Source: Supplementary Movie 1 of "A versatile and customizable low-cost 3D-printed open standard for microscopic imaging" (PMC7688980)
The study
The authors build microscopes from 3D-printed cubes and inexpensive parts. One is a small inverted bright-field microscope that sits inside a cell-culture incubator, used to film living human cells for days.

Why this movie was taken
It is a long-term recording of primary human monocytes isolated from donor blood, cultured in a 35 mm dish in X-Vivo 15 medium with serum, GM-CSF and M-CSF, which are used to differentiate monocytes to macrophages; the cells were otherwise not stimulated. It is a single-panel transmitted-light movie (10x objective) with no fluorescent marker, so grey levels do not report any molecule. Conditions were 37 °C and about 100% humidity. Images were taken at 1 per minute; the series is described as 48 h. The file opens with a text card; a clock (days, hours, minutes) is printed at lower left and reads 01d22h35m at the end. Scale bar 100 µm. The printed microscope can shift or lose focus as it warms, so whole-field changes may be instrumental.

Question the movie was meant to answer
What happens to the cells' shape, size and movement over about two days in culture, and does the image stay usable throughout?

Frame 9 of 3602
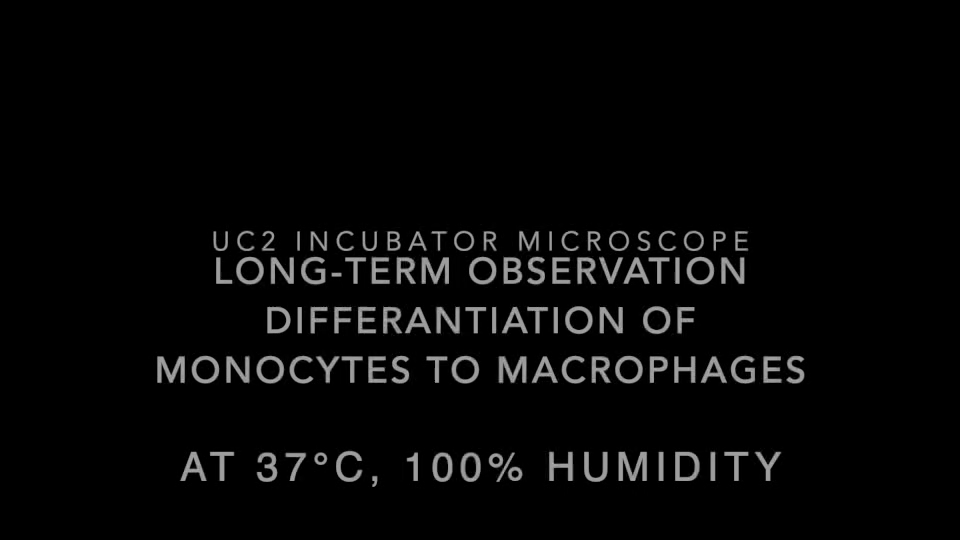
Primary human monocytes are the system here: circulating white cells, taken from donor blood, that in the body leave the vessels and mature in tissue. In suspension a monocyte is compact and roughly round. On a dish it attaches through integrins, and actin polymerisation at its edge pushes out lamellipodia that let it spread and crawl. M-CSF, acting through its receptor CSF1R, and GM-CSF, acting through its own receptor and STAT5, keep the cells alive and drive the gene programme that makes macrophages. In other cultures this takes about a week, with cells growing larger, more granular and more adherent, some elongated and others flattened, mostly without dividing. Two days should therefore catch the early part of the process.

The movie asks how shape, size and movement change over that time. Without a marker, morphology and motility can suggest differentiation but cannot prove it; surface proteins or function would have to be tested. Apoptosis, donor differences and focus drift could also alter how cells look.

No cells are visible yet. The opening card only names the intended process and the conditions, 37 °C and 100% humidity, which support normal metabolism and limit evaporation that would stress the cells osmotically. Their starting state remains to be seen.

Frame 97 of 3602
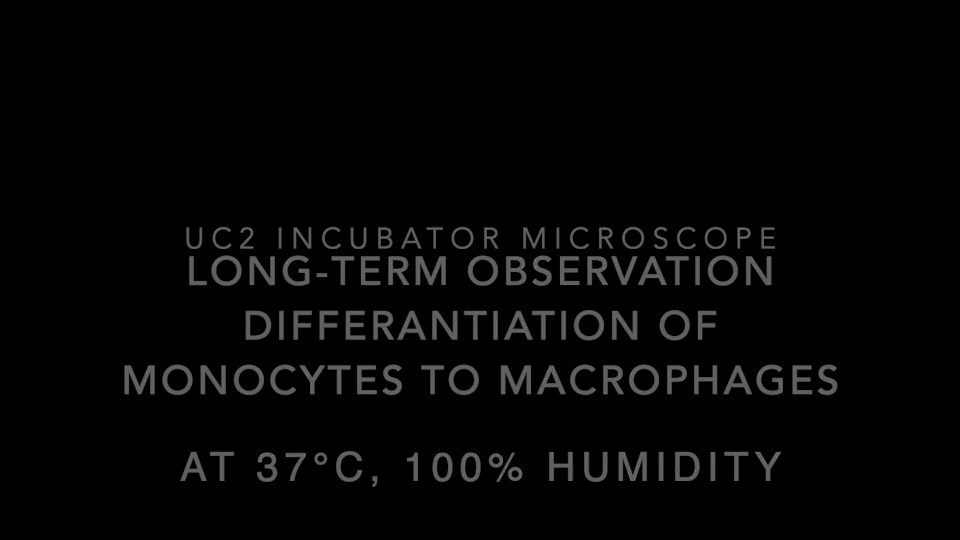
The monocytes have still not come into view, so this interval says nothing about their attachment, shape or movement. Only the opening card is shown, now fading out, and no experimental clock is running, so these frames cannot be counted as culture time.

The first cell images will need careful reading for that reason. The movie does not say how long the cells had already been in the dish with M-CSF and GM-CSF when recording began. In other cultures, blood monocytes attach and begin to spread within about an hour or two of plating, well before the slower transcriptional changes of differentiation show in their form. If the first cells are round and loosely held, they were probably filmed soon after seeding; if they are already flattened or polarised, adhesion came before the recording, and later changes would reflect motility and maturation more than first attachment.

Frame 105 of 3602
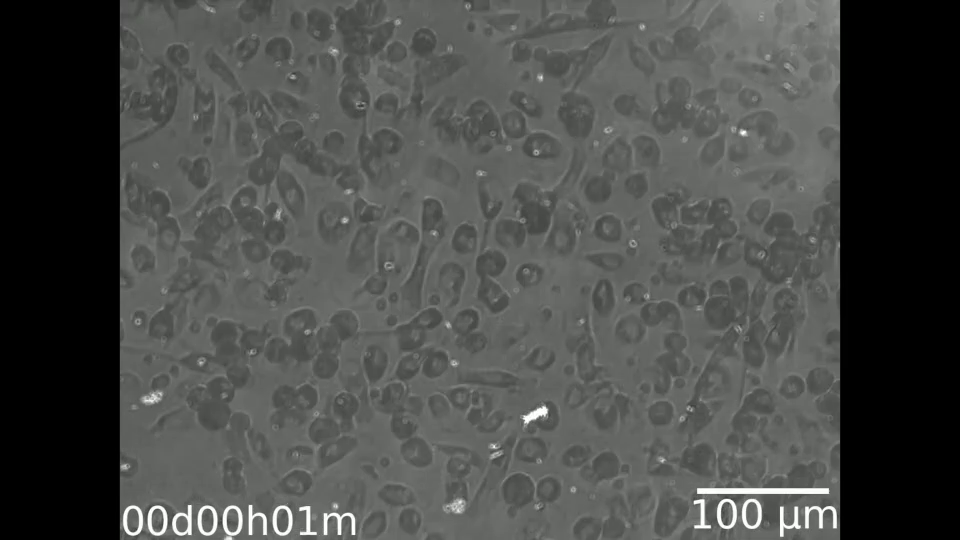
The monocytes were already attached and spreading before the clock started. At 00d00h01m many cells are stretched into spindles with tapering ends or drawn-out tails, some 50 µm or more long, lying among rounder cells roughly 20 µm across. Such polarity needs integrin anchorage plus actin protrusion at one end and myosin contraction at the other. Monocytes in suspension are smaller, typically around 10 µm, so the cells have probably flattened, grown, or both, and differentiation may have started before filming. My first note's assumption that two days would catch its early part is therefore unsafe.

The mixture of shapes probably reflects cells at different stages of spreading or in different phases of crawling; the round ones could be weakly attached, pausing or dying. Cells also touch and pile into small clusters, where adhesion and crowding could both contribute. Bodies under 10 µm might be lymphocytes or apoptotic fragments. Movement cannot yet be judged; this is the baseline.

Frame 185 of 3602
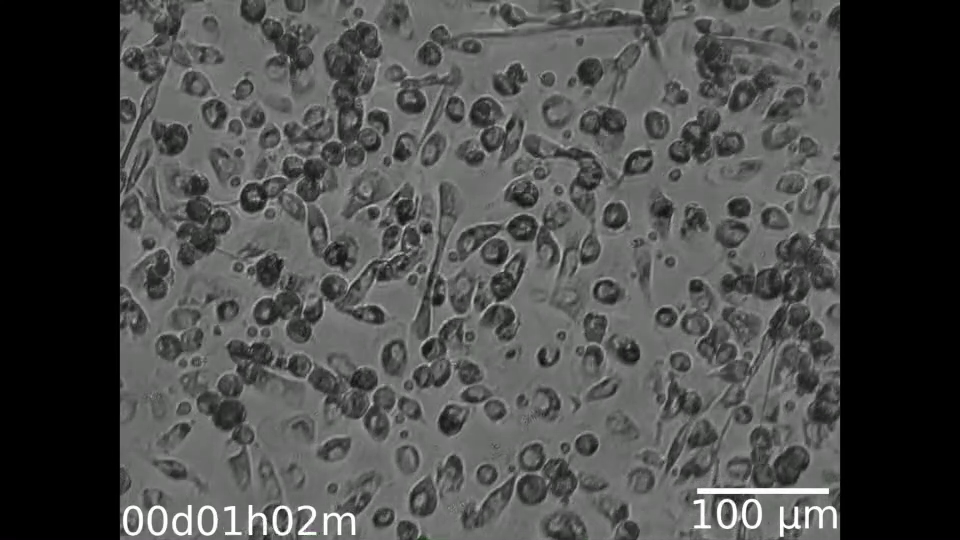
The adherent cells are remodelling their shape and swapping neighbours within the hour, so many are alive and motile, as their polarity suggested. A central spindle lengthens from roughly 80 to nearly 120 µm and reverses which of its ends is broad: from about 00h41m a broad, flat fan opens at one end, and by 1h02m the flare it began with at the other end has narrowed to a tip. That fits actin-driven protrusion switching ends while adhesions hold the old one, although the direction of travel is unclear. On the left, an oval cell becomes tapered and then spindle-shaped as it shifts by about 25 µm, and a pale, flat neighbour slides a similar distance in a different direction. The crowded group beside them tightens, then breaks into a smaller knot and separate round cells, so these contacts are temporary and probably weak.

Because neighbours move differently, stage drift alone cannot explain this. Changes this fast probably reflect cytoskeletal and adhesion turnover rather than new macrophage gene expression. Spindles, flat cells and round cells all persist, with no clear overall shift towards one form. The darker, sharper cell bodies are probably due to focus and illumination, not to granules or growth.

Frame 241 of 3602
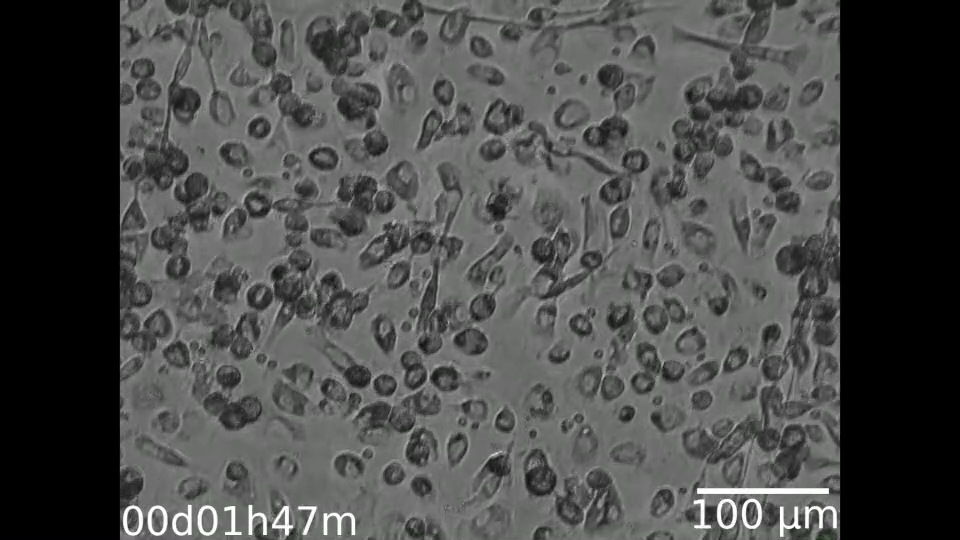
The monocytes separate into two behaviours: a few elongated cells hold their ground while smaller round or oval cells crawl around them. The central spindle stays more than 100 µm long for these 45 minutes with its fan and far end almost in place, and by the end other cells lie across its middle. It is therefore probably adhering at both ends under tension rather than travelling, so its fan need not be a leading edge.

To its left, a round cell with a pale centre barely moves while the oval neighbours beside it leave within about 20 minutes, again arguing against stage drift. Above, an oval cell stays joined to a thin process about 50 µm long. This may be a tail whose rear adhesions have not released, as in other migrating leukocytes.

Chains and clusters keep breaking and re-forming, supporting weak contacts. I see no sustained growth or shift towards one shape; the brief blurring is focus.

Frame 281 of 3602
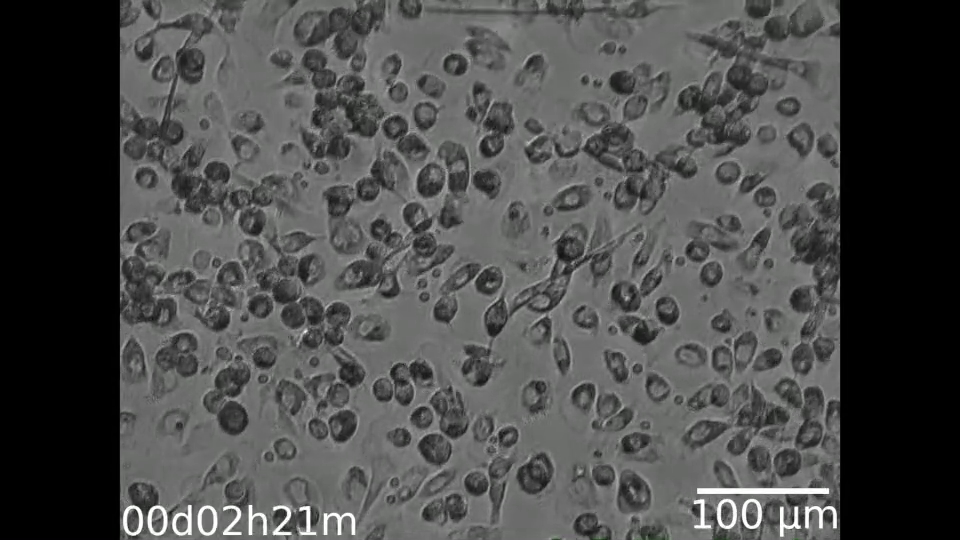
The long cells now release anchors that had held for most of an hour, so their stretched shape is a reversible mechanical state rather than a settled form. The central spindle keeps both ends fixed until about 2h04m. Over the next 17 minutes its narrow end pulls in, leaving a body of roughly half the length beside the former fan. Rear adhesions probably gave way under actomyosin tension, making the fan the firmer anchor; my last note was too ready to discount it as a front. The upper-left oval cell also loses its thin process, between 1h53m and 1h58m, which fits tail retraction or breakage.

Other spindles, including one at upper right, stay stretched, so release is not synchronised. Above the stationary pale-centred cell, a short chain and a neighbouring clump merge into a larger cluster. Near the centre, several cells line up along a long process, perhaps using it as a guide. These are rearrangements, not evidence of further differentiation.

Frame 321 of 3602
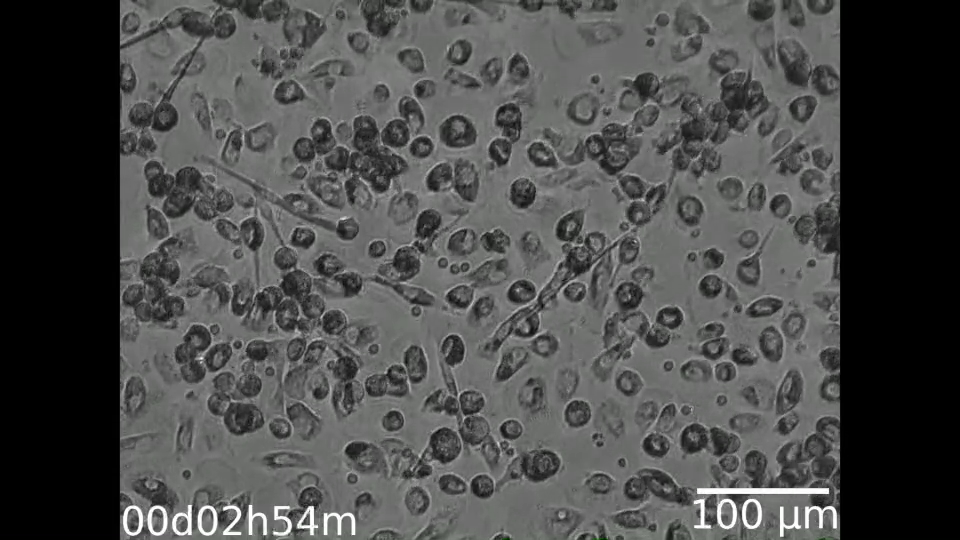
The monocytes are stretching out again as well as letting go, so elongation looks like a cycle individual cells enter and leave. Near the left-hand clusters, a thin process first clear at 2h32m at about 70 µm reaches roughly 130 µm by 2h54m. That is nearly 3 µm per minute, fast enough for crawling that pulls out an anchored tail or for active protrusion, and too fast to need growth. Meanwhile the upper-right spindle that had stayed stretched spans its full length until 2h32m; by 2h38m only the half nearer its broad end is visible, and by 2h54m the spindle is gone, which fits retraction towards the broad end.

Left of centre, one arm of a branched cell or pair shortens as another extends at an angle, suggesting that protrusion and adhesion shift to a new axis. The central strand lengthens and straightens with cells along it, but I cannot tell whether it is one cell or several end to end. The upper-left tether holds throughout, arguing against drift. The neighbouring cluster loosens, then packs into a tighter knot, again showing reversible contacts. Overall shapes remain mixed.

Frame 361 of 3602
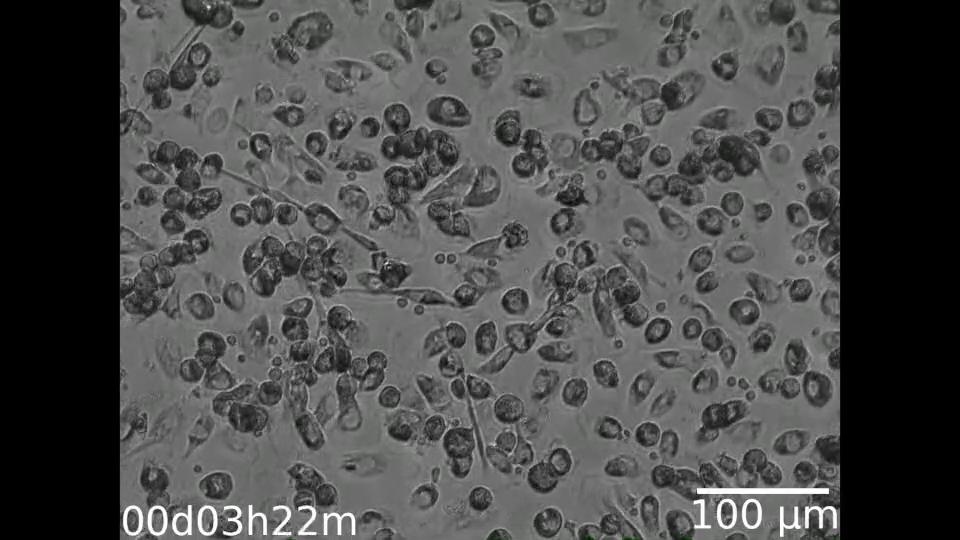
The elongated cells keep trading extension for retraction, each on its own schedule. Left of centre, a spindle stretches from about 50 to 90 µm, its far tip reaching a round cell while the other end stays by the left-hand cluster. At roughly 1.5 µm per minute, this fits protrusion or crawling against a held tail, although a round cell may have hidden part of it at first. The long central strand keeps most of its length to about 3h11m, then loses its upper arm by 3h22m, probably by retraction. What remains includes a distinct oval body, making a chain of cells more likely than one giant cell.

Above the new spindle, an oval cell flattens into a pale fan nearly 50 µm long with hardly any travel. That is spreading, probably by lamellipodia, and is not in itself evidence of maturation. A nearby knobbly cell could be blebbing or dying. Small round bodies barely move between the rearranging cells, suggesting they are non-motile and again arguing against drift. Overall shapes remain mixed.

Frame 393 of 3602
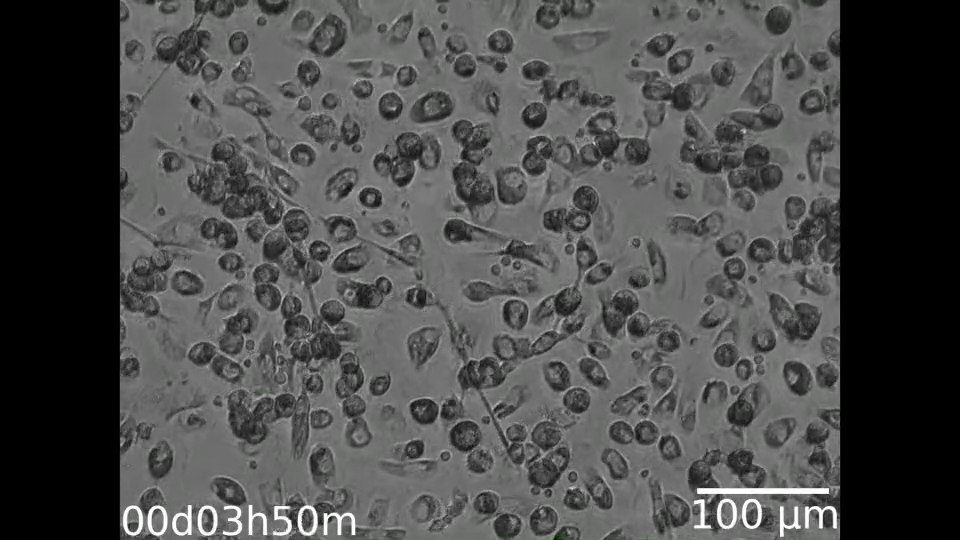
The stretched cells now keep their tension longer, and rounder neighbours gather along them. The bipolar cell left of centre stays extended for the full 28 minutes, its oval body between two thin processes, so both anchors are probably holding. Beside it, the packed left-hand cluster opens out, and by 3h50m round cells form a chain along its upper process and down a second strand. Contact guidance or weak adhesion could do this, as could crowding; nothing shows that the strands pull the cells.

The horizontal spindle loses its left tail by about 3h34m. By 3h50m its compact body trails a thin process toward the central chain, consistent with protrusion and anchorage being reassigned.

The pale fan that flattened earlier is overrun by darker round cells from about 3h34m, but a thin pale margin still shows beneath them at 3h50m, so the cell has probably stayed spread under its neighbours rather than retracting. The pale-centred cell beside it also keeps a smooth, fairly flat outline. The knobbly cell cannot be followed with confidence, leaving its fate open. Shapes remain mixed.

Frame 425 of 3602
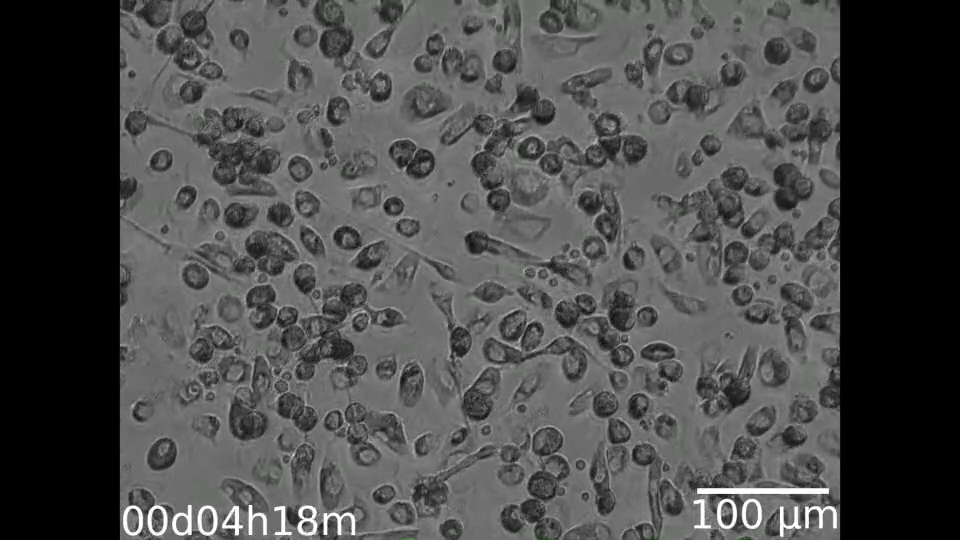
Some monocytes flatten more firmly onto the dish while others keep making and dropping long processes, so spreading and traction continue side by side. The pale-centred cell above mid-field widens from about 25 to nearly 40 µm with little net travel, and a spindle to its lower right broadens into a flat oval almost in place. Lamellipodial spreading with new adhesions would do this; focus alone would not, as neighbours keep their outlines. The thin fan that round cells had covered also comes back into view as they move off, still flat and about 50 µm across at 4h18m, so it has probably stayed spread for nearly an hour.

The central chain loses its long lower arm between 3h56m and 4h07m, probably by retraction. Right of centre, a tapering process about 60 µm long appears by 3h56m and is gone by 4h13m, putting its lifetime near 20 minutes.

The left-hand chain of round cells splits into separate clumps, yet a thin, nearly bare strand of the bipolar cell remains stretched. The riders were therefore probably only loosely attached and did not hold it up. Shapes remain mixed.

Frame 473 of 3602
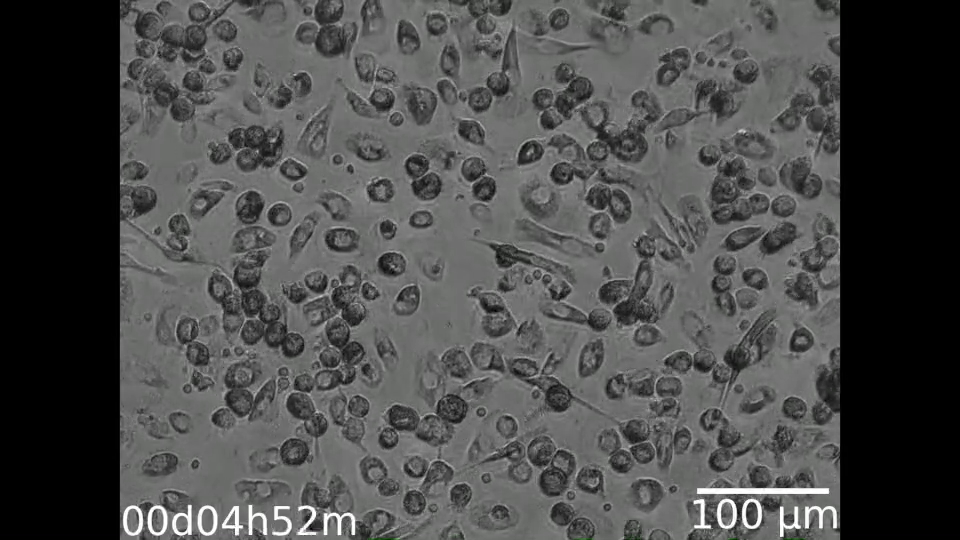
Some elongated monocytes now show a direction of travel: the front advances and the body follows while the rear stays anchored. In a lower-right cell the broad front moves forward by roughly 35 µm and the body by about 25 µm, nearly 1 µm per minute. The rear tip hardly shifts, so a thin tail is drawn out and the cell lengthens from about 50 to 90 µm. The dark central cell does the same on a smaller scale. Actin protrusion in front with slow release of rear adhesions would do this; a spiny body near the first cell stays put, so drift would not.

Elsewhere, the bipolar cell's long strand is no longer visible by about 4h41m, probably through retraction. The thin fan below the pale-centred cell draws itself into a spindle of roughly 70 µm, so its long spreading was reversible, whereas the pale-centred cell stays flat. The oval that had broadened nearby is still wide at 4h41m, when a separate spindle of about 65 µm has stretched out alongside it. The spiny body may be dying or ruffling. Shapes remain mixed, without a clear sign of maturation.

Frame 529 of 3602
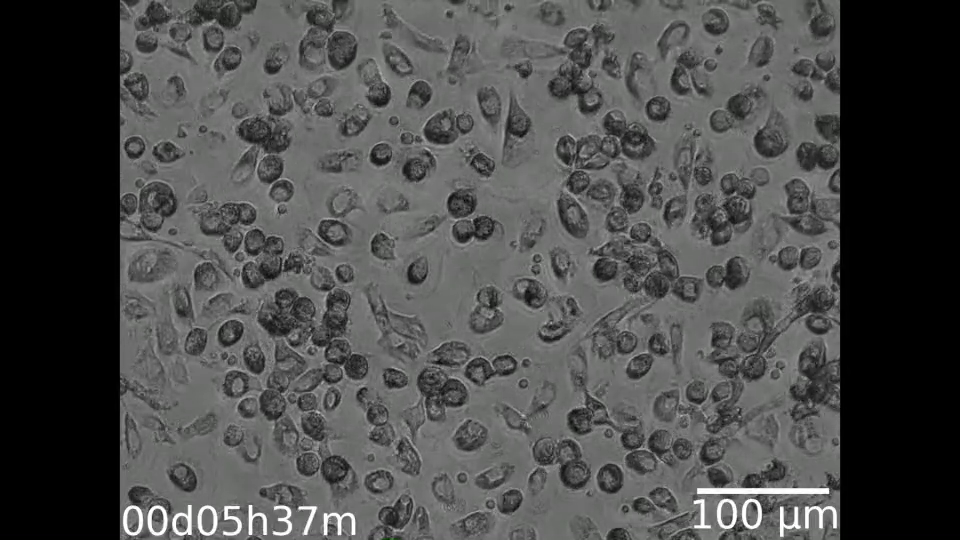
The monocytes complete or abandon several of their long extensions, and spreading itself proves reversible. The lower-right cell that was advancing reaches a little farther until about 5h09m, its thin rear tail disappears by 5h14m, and a thick strand roughly 70 µm long then stays stretched between two round bodies. Rear adhesions probably let go, but the cell did not travel on, so the strand may now be anchored at both ends. The long central cell vanishes between 5h14m and 5h26m, probably through retraction, while a new spindle, also about 70 µm, stretches out below the right-hand cluster.

That cluster first packs into a tight knot, then opens into a loose ring, again suggesting weak contacts. The pale-centred cell, which I had contrasted as staying flat, narrows to an oval after 5h14m and shifts by about 20 µm, so its spreading was longer-lived but not lasting. Other cells newly flatten left of centre. Overall shapes remain mixed, without a clear sign of maturation.

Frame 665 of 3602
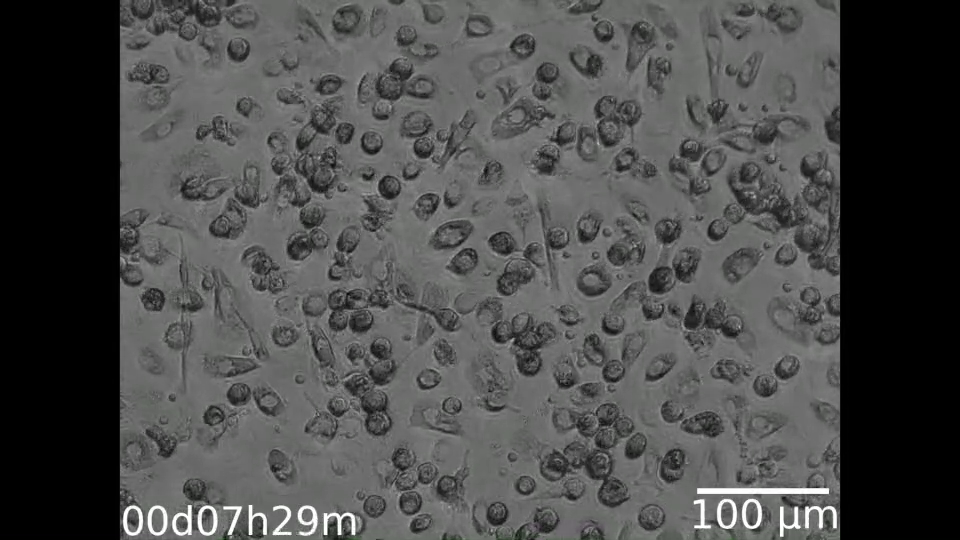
The monocytes now build some of their longest strands yet, then lose them end by end. On the right, a thin spindle about 65 µm long at 5h59m reaches roughly 105 µm by 6h16m and 150 µm by 6h33m, or about 2.5 µm per minute; round cells cover its middle, so it may be two cells in line. By 6h45m its upper part has come away, and the remainder shrinks towards its lower end, from about 85 to 35 µm by 6h56m, before it is lost. A second strand to its left grows from about 60 to 110 µm, holds until 6h50m, then shortens to about 45 µm by 7h01m and is gone by 7h07m. Steady lengthening followed by one end letting go fits traction until an adhesion fails; shortening spread over ten minutes or more suggests the cell retracts actively, perhaps by actomyosin, as well as any quick recoil. The thick strand from my last note holds until about 6h39m, so anchorage can outlast an hour.

The loose ring beside them knots by 5h59m and then disperses, whereas the cluster above survives, loosening and repacking. New strands replace the lost ones, including one of about 120 µm on the left by 7h29m. Turnover continues among mixed shapes, without a clear sign of maturation.

